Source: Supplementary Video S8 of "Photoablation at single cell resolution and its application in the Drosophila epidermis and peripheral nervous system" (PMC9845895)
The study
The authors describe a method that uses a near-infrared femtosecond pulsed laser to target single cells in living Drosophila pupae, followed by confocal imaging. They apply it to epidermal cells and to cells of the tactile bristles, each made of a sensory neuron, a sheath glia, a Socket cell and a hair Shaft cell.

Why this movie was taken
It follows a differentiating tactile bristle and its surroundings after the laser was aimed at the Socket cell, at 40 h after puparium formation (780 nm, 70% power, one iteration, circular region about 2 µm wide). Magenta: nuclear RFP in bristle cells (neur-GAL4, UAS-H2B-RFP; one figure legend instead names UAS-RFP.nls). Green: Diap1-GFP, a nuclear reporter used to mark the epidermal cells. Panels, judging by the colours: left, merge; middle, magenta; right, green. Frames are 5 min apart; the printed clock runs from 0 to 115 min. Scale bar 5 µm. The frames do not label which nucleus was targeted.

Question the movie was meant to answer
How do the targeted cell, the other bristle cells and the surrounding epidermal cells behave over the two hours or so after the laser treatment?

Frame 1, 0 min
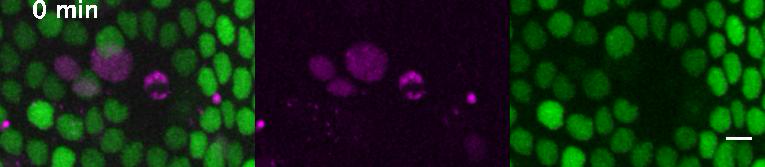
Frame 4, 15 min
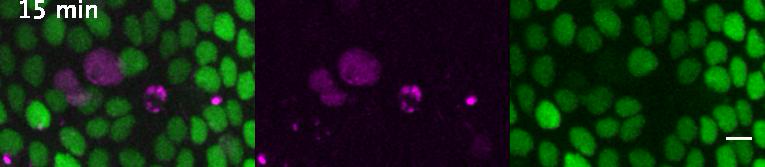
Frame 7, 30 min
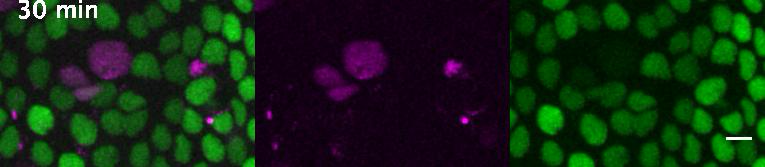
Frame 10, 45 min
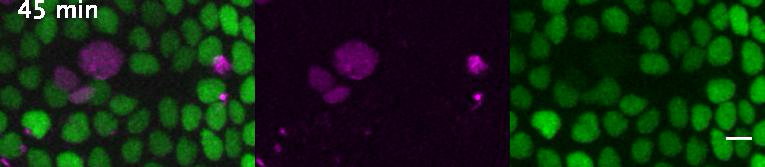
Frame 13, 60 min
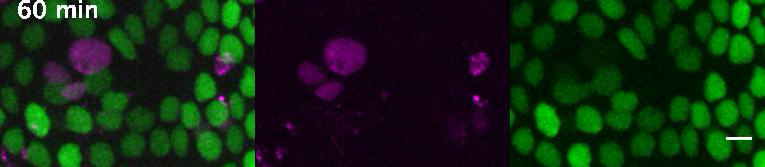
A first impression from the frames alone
The dead bristle nucleus waits about 15 min, then travels as one piece away from its sisters. Seen: the hollow H2B-RFP rim stays near its starting place until about 15 min, shifting only 2-3 µm. It then moves in a persistent direction, about 10 µm by 30 min and farther by 45 min, into the band of epidermal nuclei. It remains one object while it changes from ring to compact mass. Inference: a lag followed by directed travel suggests that something arrives and hauls it, or that converging epidermal cells squeeze it out; simple decay in place would not do this. A companion recording shows an injured bristle nucleus that stays beside its sisters, so travel is a variable outcome that needs explaining.

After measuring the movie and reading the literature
Killed socket-cell nucleus slides away before vanishing
In one recording, the damaged nucleus of a laser-killed fly bristle socket cell barely shifted for 10-15 minutes, then travelled about 13 µm sideways in half an hour, farther than any tracked skin-cell nucleus nearby, and disappeared; what moved it cannot be seen.

What moved the remnant is untested: no blood-cell or membrane label, no depth, and only 1 Socket-ablation time-lapse. In the other informative recording (a Shaft cell) the remnant did not travel: 0 of 1, staying 6-9 µm from its sisters until about 110 min.

What is seen is solid for this one bristle. The before/after recording shows that the nucleus hit by the laser becomes a hollow, two-capped ring within 10 s. After removing field drift, the ring moves 1.8 µm net by 15 min, then 9.2 µm by 30 min in three even, aligned steps and 13.6 µm by 45 min. Allowing each neighbour its own best window, 0 of 34 epidermal nuclei match the 15-min distance (largest 3.7 µm) and 0 of 31 the 30-min distance (largest 5.1 µm). So the tissue layer does not move with it. The remnant then wanders, almost vanishes at 50 min, returns at 55 min and is gone at 65 min while its sisters stay bright.

For the cause, I rank carriage by an unlabelled scavenger cell beneath the skin at about 45% and extrusion plus squeezing by converging skin cells at about 40%. Carriage is favoured by speed, by overlap with skin nuclei in projection and by the vanishing and return. Squeezing is favoured by a skin nucleus moving about 6 µm into the gap behind the remnant, and by a clearing that had opened on the side it first moved towards (tentative registration); it explains less well why the remnant goes on past the clearing.

One line of evidence in my first version did not survive. A bright speck seemed to approach the remnant, as the contents of a scavenger might. Their steps are uncorrelated (r -0.15, p 0.72; frames 4-10 r -0.43, p 0.93), and the approach appears equally if the speck is held still. Puncta seen later cannot be traced to the remnant.

The paper reports death, extrusion and gap closure; Fig. 6B shows the 15 and 20 min positions but not the later journey, and neither lag nor travel is described. The nearest opened paper, on the pupal leg, shows extruded cells being taken up by motile macrophage-like cells. What is left is one measured, unremarked journey, probably an instance of known clearance. Labelled hemocytes and membranes in z-stacks at 1 min or less, over many ablations, would decide.

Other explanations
1) Passive basal extrusion plus sideways squeezing by converging epidermis, about 40%. FOR: the legend reports extrusion; an epidermal nucleus moves about 6 µm into the space between shaft and remnant over frames 1-7 (by eye); by the green registration at least one epidermal nucleus lower right of the target is only a faint haze at clock 0 and local green coverage falls from 0.38 to 0.09, so the remnant first moves towards an enlarged clearing. AGAINST: it continues past the clearing among the far nuclei, exceeds every tracked nucleus, and leaves and re-enters view.
2) Free debris moved by hemolymph flow or jolts, about 10%. FOR: late back-and-forth steps. AGAINST: three even, aligned steps in frames 4-7.
3) Different bodies mistaken for one, about 5%. AGAINST: one such body per frame, steps no larger than before.
4) Whole-tissue drift or shape-change artefact: excluded.
5) Uptake by an epidermal neighbour (for example the large bright nucleus alongside in frames 6-9): not separable from the best explanation or rival 1 without membranes; against it, the remnant later leaves that nucleus's side.

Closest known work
Nearest: PMC11611951 (opened, passages): in the pupal leg, basally extruded epithelial cells, nucleus included, are phagocytosed by motile macrophage-like cells. Same: pupal epithelium, basal extrusion, mobile phagocytes. Differs: developmental apoptosis, phagocytes visible. What is left as new: only the measured lag and sideways journey of one laser-killed Socket nucleus.
PMC7612538 (opened, passages): embryonic macrophages keep basal motility whatever their corpse burden. Differs: embryo, apoptosis.
PMC6101747 (opened, passages): pupal hemocytes migrate to laser wounds and phagocytose necrotic debris. Differs: large wounds, no single nucleus tracked.
PMC10104782 (opened, passages): ablation of Socket, Shaft and F-Cell in the same organ; no remnant travel or hemocytes in the passages read.
PMC10108703 (abstract only): dying epithelial cells mostly extruded basally and engulfed by macrophages.
No paper found in these searches tracks a laser-killed bristle nucleus sideways.

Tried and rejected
Drift and shape-change artefacts: rejected. Best-window selection: rejected, 0 of 34 and 0 of 31 tracks match. Whole-field focus loss: rejected. Speck as a co-travelling phagocyte marker: I first counted its approach as support; tested in a check, it fails and is withdrawn. Registration of Video S7: script error, redone; magenta and green gave different offsets (31,-8 and 26,-15 px; correlation 0.44, 0.55), so the lost neighbour nucleus is tentative, and damage versus movement out of depth is unsettled. In Video S6 sister and remnant masks merge in many frames; distances come from frames where they separate (1, 6, 15-22).

